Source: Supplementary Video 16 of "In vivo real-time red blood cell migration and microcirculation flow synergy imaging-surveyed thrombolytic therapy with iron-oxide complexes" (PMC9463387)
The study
The authors induce a thrombus in a leg vessel of living, anaesthetised ICR mice by wrapping it with filter paper soaked in ferric chloride. They follow red blood cells and blood flow with capillary microscopy (CM) and laser speckle imaging, with or without clot-dissolving drugs.

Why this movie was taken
It belongs to the series on IPN@UK (urokinase on iron-oxide nanoparticles), injected into the tail vein 20-30 min after thrombosis was detected. This recording was made 2 h after injection; others cover the baseline, 10 min, 1, 6 and 12 h. Single greyscale CM view, label-free: 420 nm light with crossed polarizers, contrast from light absorption by red blood cells, which appear dark. Camera rate 60 Hz; playback rate not stated. No printed clock, scale bar or labels; the file appears resized, so scale is uncertain. Which vessel is in view is not labelled.

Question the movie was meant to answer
What is the state of red blood cell movement and blood flow in the field 2 h after IPN@UK injection?

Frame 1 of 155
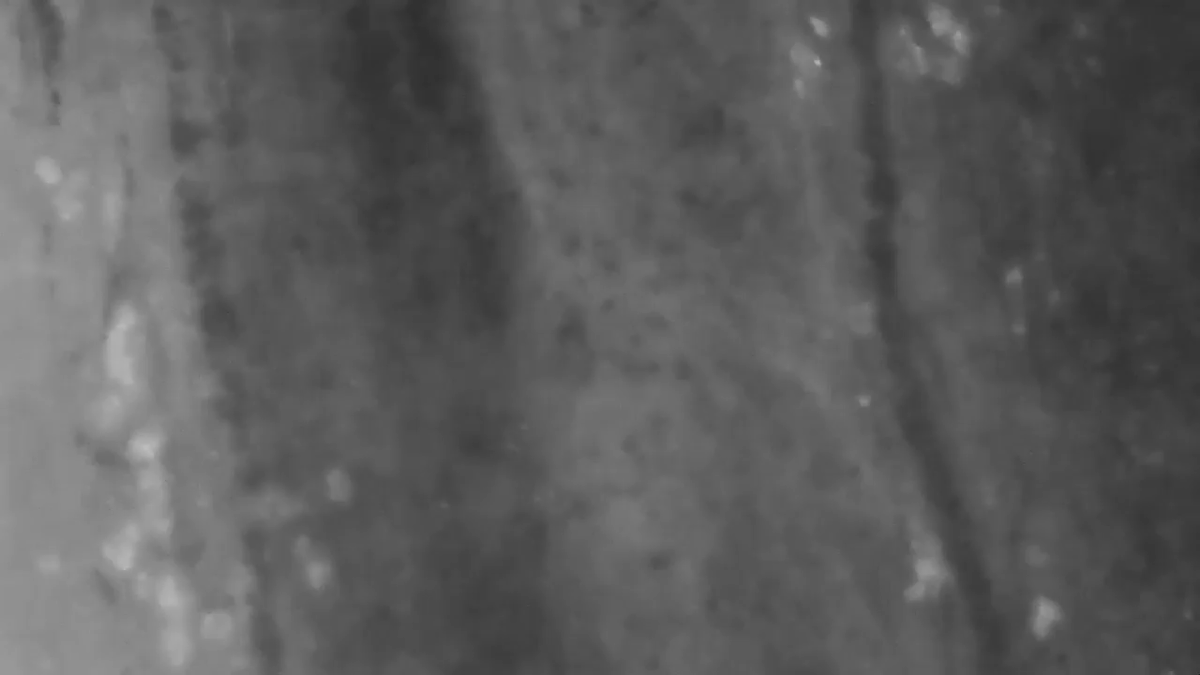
The system is the circulation of a living mouse leg, labelled as two hours into clot-dissolving treatment. Haemoglobin absorbs 420 nm light strongly, so red cells serve as their own marker: a vessel looks dark where it holds many of them and pale where plasma, or a clot poor in red cells, takes their place. Normally the heart drives these cells through as a moving column. Ferric chloride injures the vessel wall, and in other work this makes platelets adhere, thrombin form and fibrin trap red cells. Urokinase, carried here on iron-oxide particles, converts plasminogen to plasmin, which cuts fibrin and can reopen the lumen.

A narrow vessel holds a continuous, fairly even dark column along its visible length, so red cells fill it with no obvious gap. The broad band beside it, probably a larger vessel or a neighbouring pair, absorbs unevenly: it is darkest along the side facing the narrow vessel, paler in the middle, and edged by a patchy dark line on the far side. Red cells may be streaming unevenly there, or residual clot may occupy part of the lumen; overlying tissue could also contribute. A filled vessel can be flowing or stagnant, so the test is whether these absorption patterns move along the vessels in later frames.

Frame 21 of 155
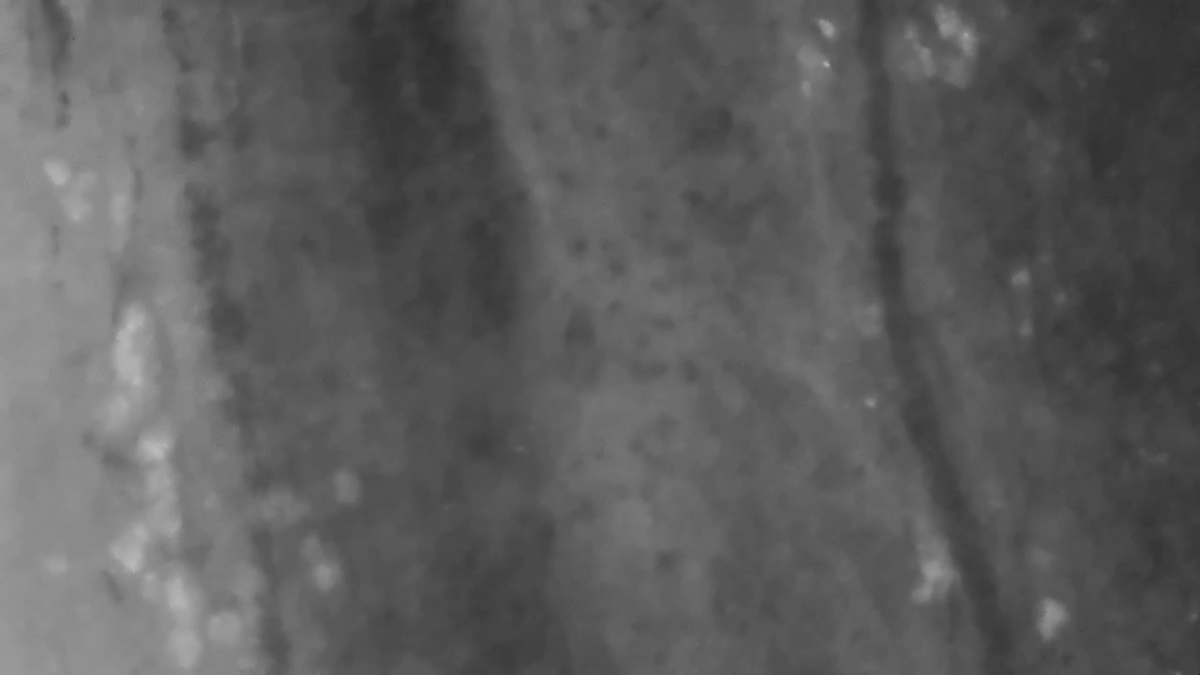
Over these 20 frames, the red cells show no displacement along either vessel that I can follow. The narrow vessel stays filled by an unbroken column of nearly constant width, and its small bulges keep their places relative to the surrounding tissue, so they probably reflect the shape of the lumen or wall rather than cells passing through. The unchanged column does not prove stasis: densely packed red cells leave few plasma gaps to track, and fast flow can blur those that exist.

In the broad band, red-cell absorption stays strongest on the side facing the narrow vessel, and the patchy far edge persists. The faint mottling inside it stays in place and varies no more than the tissue outside. Vessels and extravascular tissue rock sideways together by a small fraction of the narrow vessel's width, early in the interval and again at its end, which a breath, a muscle twitch or a slight shift of the leg under the camera could cause; that is not blood transport. Whether the clot has dissolved remains open.

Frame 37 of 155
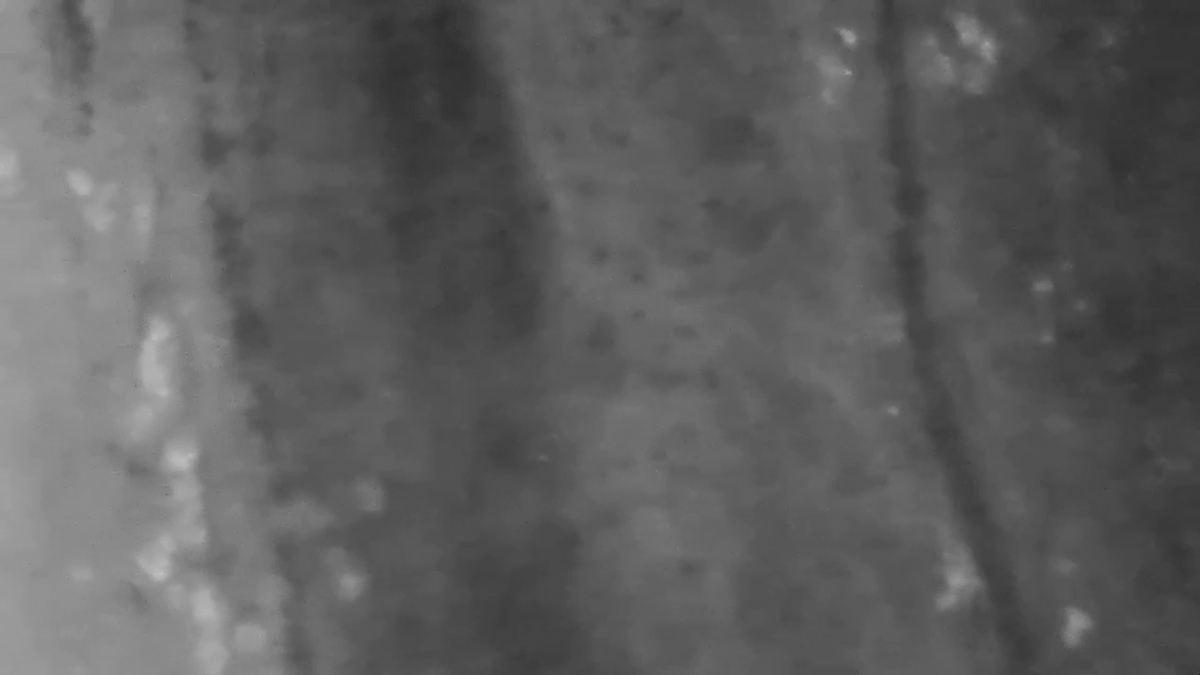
The leg tissue moves as a unit over this interval, while blood transport inside the vessels stays undetected. Both vessels and the spots in the tissue between them swing slightly one way and back, slide a little along the vessels, then accelerate together toward the narrow vessel's side in the last few frames. A breath, a muscle twitch or a shift of the leg under the camera could do this; flowing blood would slide along a vessel relative to its wall.

The patchy line on the broad band's far edge is more informative than the uniform columns, because its separate dark clumps could reveal flow. They keep their order and spacing and travel only with the tissue. If they are red cells, that group is probably stagnant or stuck to the wall; they could also be fixed tissue features. The broad band keeps its uneven absorption, and the narrow vessel stays filled without a visible gap or change in calibre, so fast, unresolved flow remains possible in both. Nothing here shows clot breaking up.

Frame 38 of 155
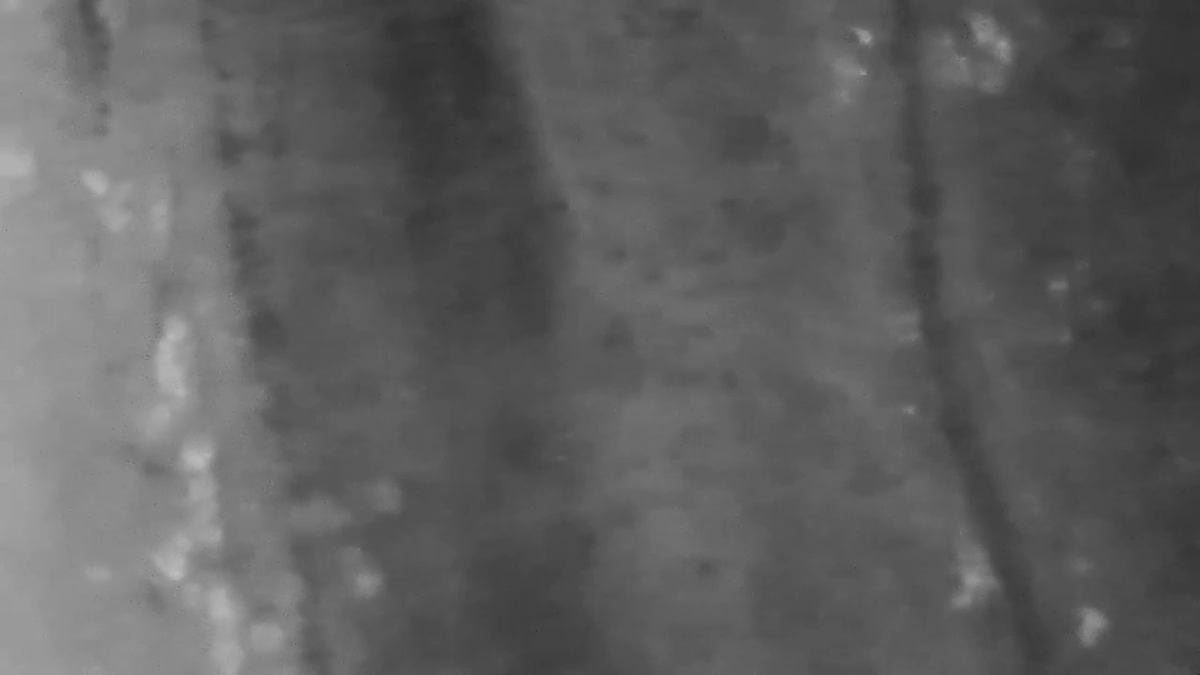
The leg tissue makes a quick sideways movement in this single frame step, about half the narrow vessel's width, continuing the drift toward the narrow vessel's side. Both vessels, the dark clumps on the broad band's far edge and the spots between them all shift by nearly the same amount, across the vessels rather than along them. The tissue is therefore being carried almost rigidly; a breath, a muscle twitch, or a knock to the leg or camera would all look like this. Blood moving inside a vessel would instead slide along its wall, and that is not visible here.

Relative to the tissue, red cells show no resolvable displacement. The edge clumps keep their spacing, the broad band keeps its uneven absorption, and the narrow vessel stays filled at the same calibre. One frame step is too short to exclude slow flow, and a uniform column could hide fast flow, so this step adds no evidence for or against clot dissolution.

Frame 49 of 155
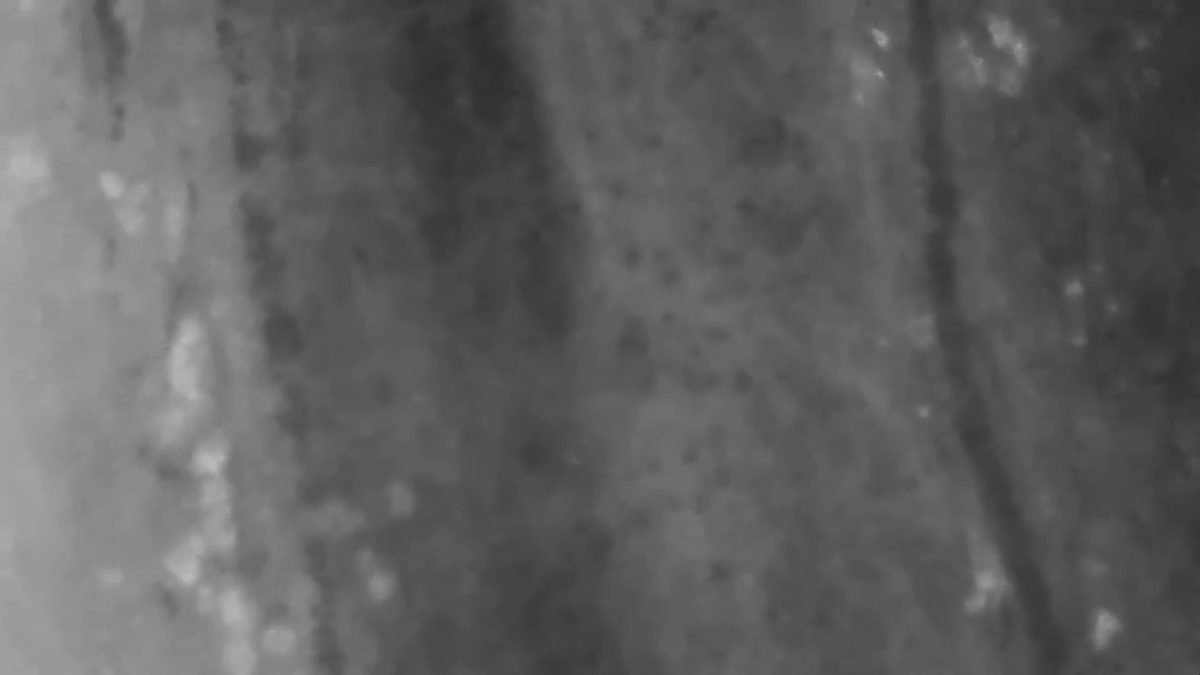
The leg tissue slows after its sideways movement, and red cells still show no resolvable transport. Both vessels and their surroundings drift together a little further toward the narrow vessel's side, almost pause, then shift slightly again by the end. The slowing could be the late part of a breath, the relaxation of a twitch or the end of a camera shift; the movement itself does not say which.

With less motion blur, small dark spots between the vessels become distinct and keep their arrangement. They could be trapped or leaked red cells, or fixed tissue structures. Faint spots over the broad band also hold their places relative to the clumps on its far edge. Similar spots lie outside the band, so these may sit in overlying tissue and cannot establish that blood below is stagnant. This is one of the calmest stretches so far, and the narrow vessel stays filled, with no moving gap and no change in calibre. Clot lysis and restored flow remain unproven.

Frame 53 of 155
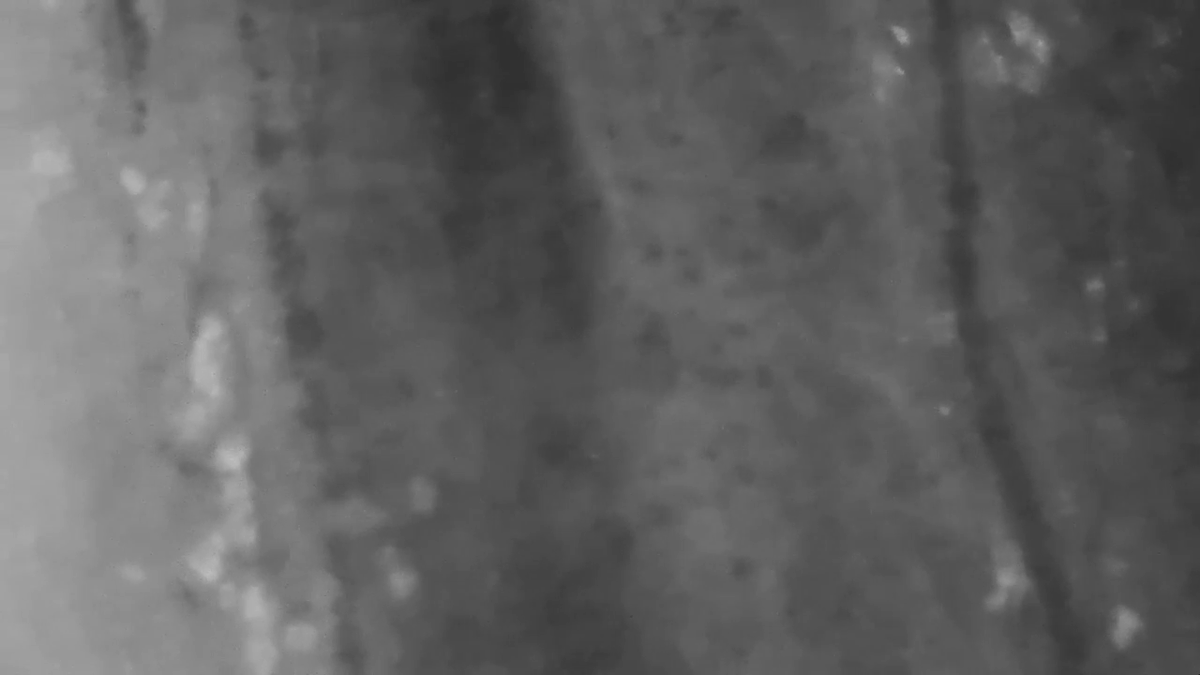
The leg tissue starts moving again after a near standstill, while red cells still show no transport relative to it. Both vessels hold still for the first frame step, begin to move toward the narrow vessel's side in the second, move fastest in the third, and continue more slowly in the fourth, with a slight slide back along the vessels. A smooth rise and fall of this kind could come from one breath, a muscle twitch, a transmitted arterial pulse or a shift of the leg under the camera; without a known playback rate I cannot match it to a breathing or heart rhythm.

The dark clumps along the broad band's far edge keep their order and spacing and travel with spots outside the band. This supports their being fixed tissue features or stationary red cells. The narrow vessel shows no visible pulse in calibre and no plasma gap, so its red-cell column could be stagnant or flowing too uniformly to track. Lysis remains undemonstrated.

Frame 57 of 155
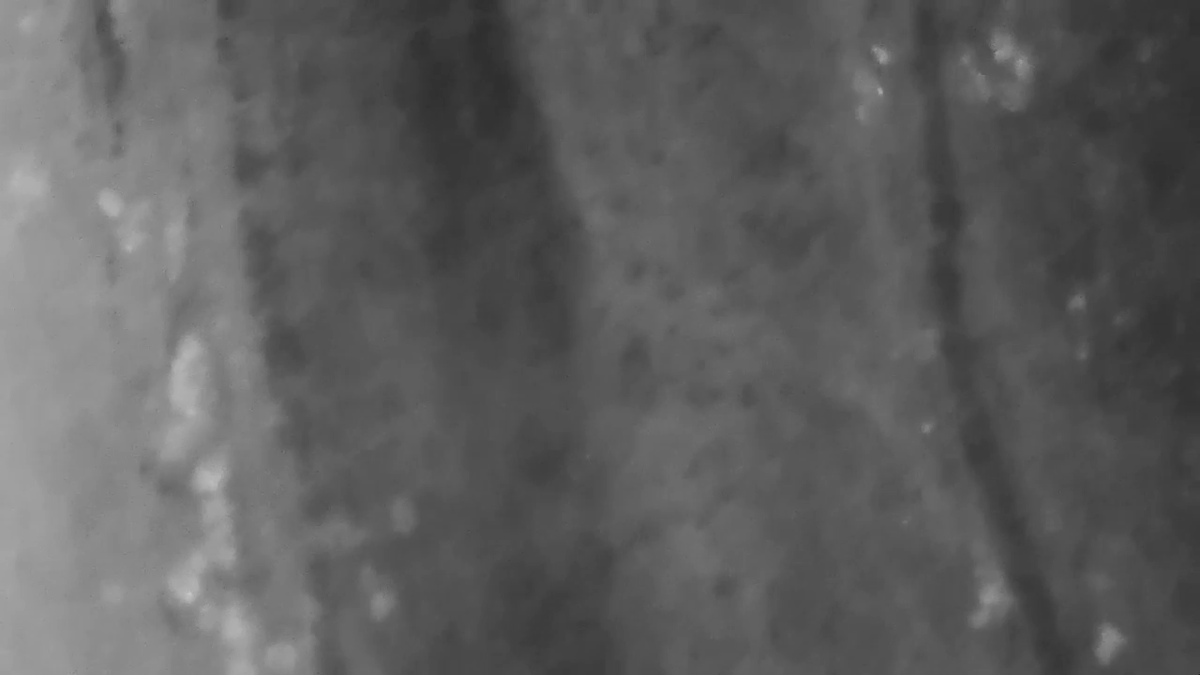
The leg tissue reverses course, moving back away from the narrow vessel's side and, for the first time clearly, along the vessels by about as much. It moves quickly over the first two frame steps, stops in the third and starts again in the fourth. Elastic recoil after a breath or muscle twitch could bring it back sideways, but the lengthwise part does not retrace any earlier movement of comparable size, so a new pull or a shift of the leg under the camera is also possible.

The lengthwise part could mimic blood flow, but spots outside the vessels make much the same shift. The edge clumps of the broad band move with that local tissue, as does a slight bulge in the narrow vessel, so neither reports red-cell transport. The tissue beyond the broad band moves about a quarter further than that beside the narrow vessel, probably because the leg rotates or deforms a little.

The narrow vessel stays filled at unchanged calibre, and the broad band keeps its uneven absorption. Restored flow is neither shown nor excluded.

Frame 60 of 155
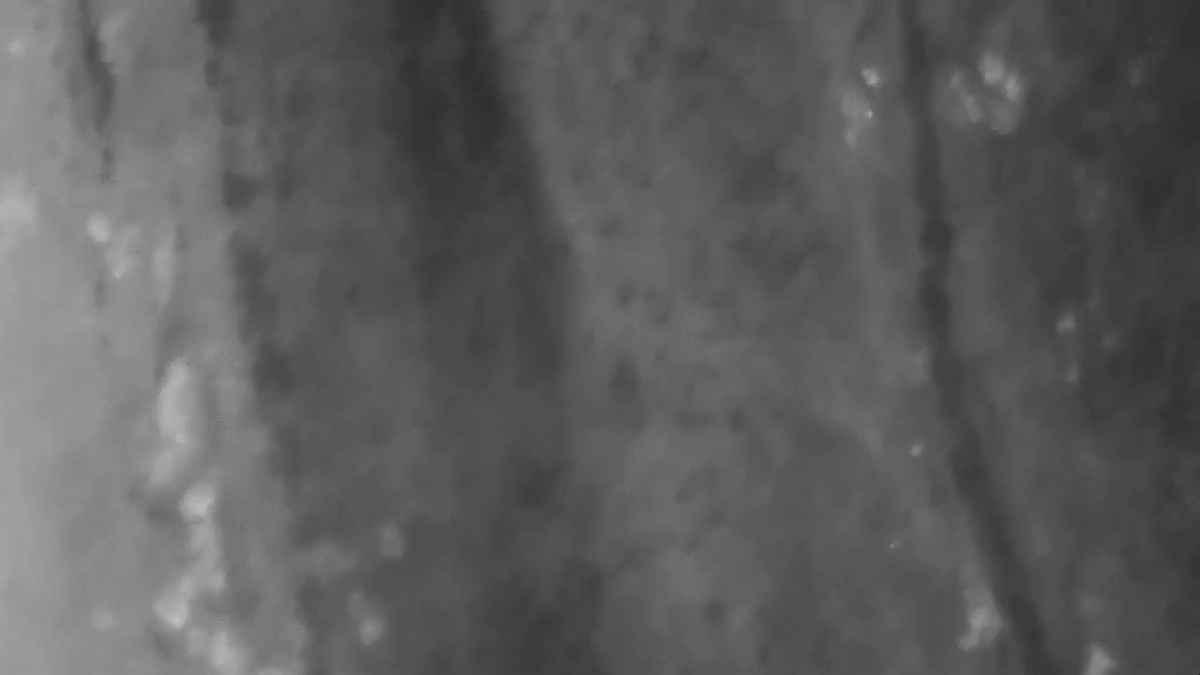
The leg tissue keeps moving after its restart, now more along the vessels than across them, while red cells still show no transport of their own. Lengthwise motion is fast in the first two frame steps and falls to less than half in the third, while the sideways slide away from the narrow vessel's side grows. The direction of movement is therefore changing from step to step, as an uneven breath, repeated muscle twitches or an unsteady shift of the leg under the camera could produce.

This is the interval most easily mistaken for flow. Yet the narrow vessel's bulge, the clumps on the broad band's far edge and the spots between the vessels all make nearly the same shift, so the vessels carry their contents with them. The bulge is therefore probably lumen or wall shape. Both vessels keep their calibre and their pattern of dark and pale patches, so slow flow, or fast flow in a uniform column, remains possible and clot lysis undemonstrated.

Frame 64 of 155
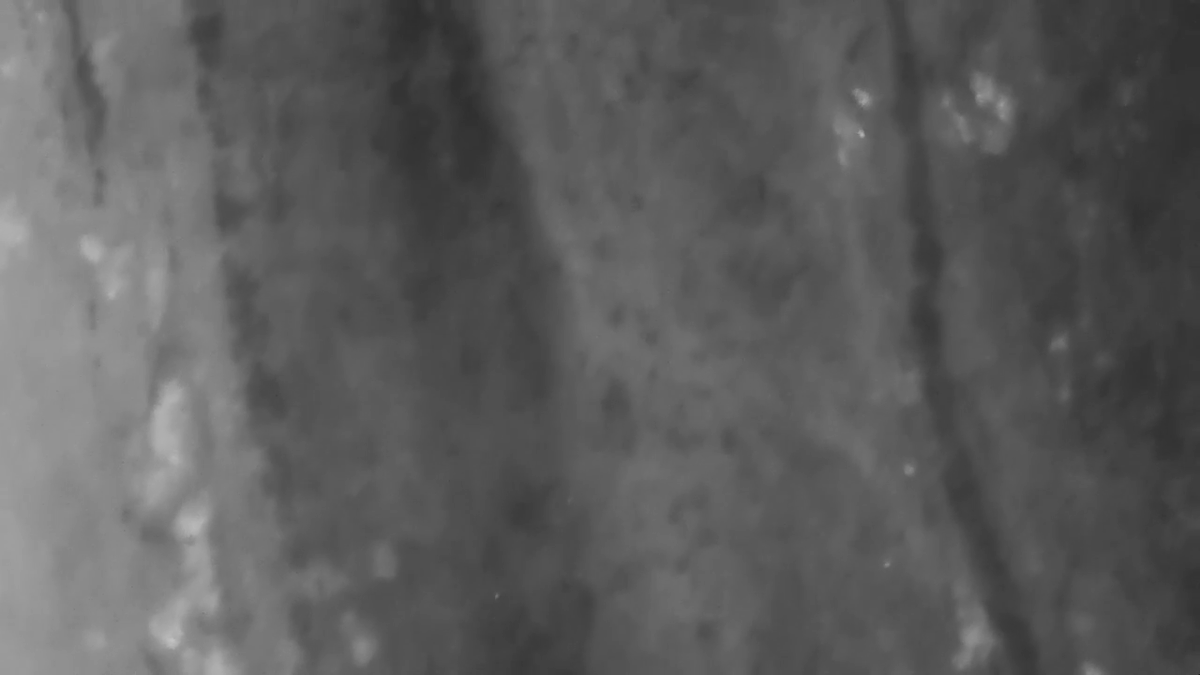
The leg tissue continues its lengthwise slide, fastest in the first two frame steps and then slower, while still easing away from the narrow vessel's side. Red cells show no transport of their own. The slide has now carried on through several changes of speed, which fits an uneven pull, perhaps from breathing or muscle twitches, or a gradual shift of the leg under the camera.

A thin, interrupted dark line in the tissue beyond the broad band gives a better test than the filled columns. It may be a small vessel with short runs of red cells separated by plasma, and such gaps would reveal even modest flow. Its segments keep their lengths and spacing and shift by the same amount as neighbouring tissue, so any red cells there are probably stationary. The line could instead be one vessel dipping out of view, or a fixed tissue fold.

The broad band's edge clumps and the narrow vessel's bulge also travel with the tissue. Flow within those two vessels, and clot lysis, remain unresolved.

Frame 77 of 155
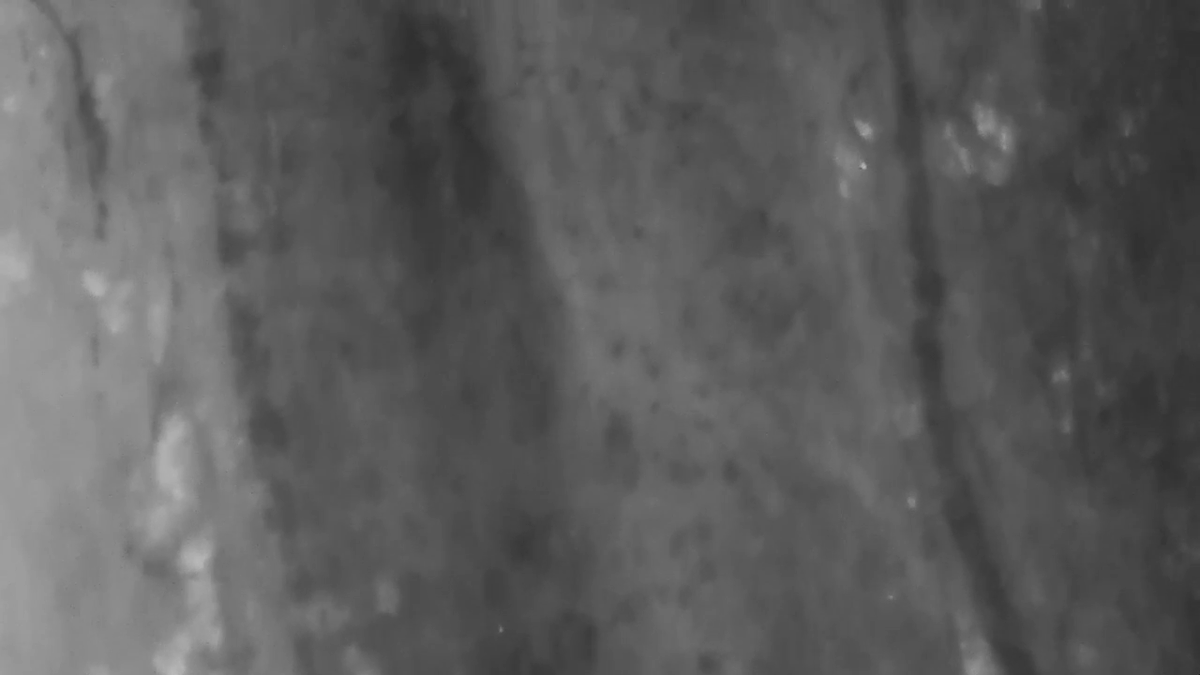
The leg tissue keeps sliding along the vessels in steps, while red cells still show no transport relative to it. It starts nearly still, moves, creeps, then moves fastest at the end, with little sideways motion. These repeated restarts could come from an uneven breath, muscle twitches, transmitted arterial pulses or a stepwise shift of the leg under the camera, and the movie cannot separate them.

The slide brings new tissue into view. The thin interrupted line beyond the broad band curves away near the edge of view, which makes a small vessel somewhat more likely than a straight fold. Its segments and gaps stay the same while moving with their neighbours, so any red cells in it are probably stationary. The darkest side of the broad band still gives way to a paler stretch, as it did at the start. The lower part of that dark side has brightened slightly, but the tissue beside it brightens too as the slide carries both through an unevenly lit field, so this does not show red cells leaving or lysis.

The edge clumps keep their spacing and the narrow vessel stays filled at the same calibre, so flow in both remains unresolved.

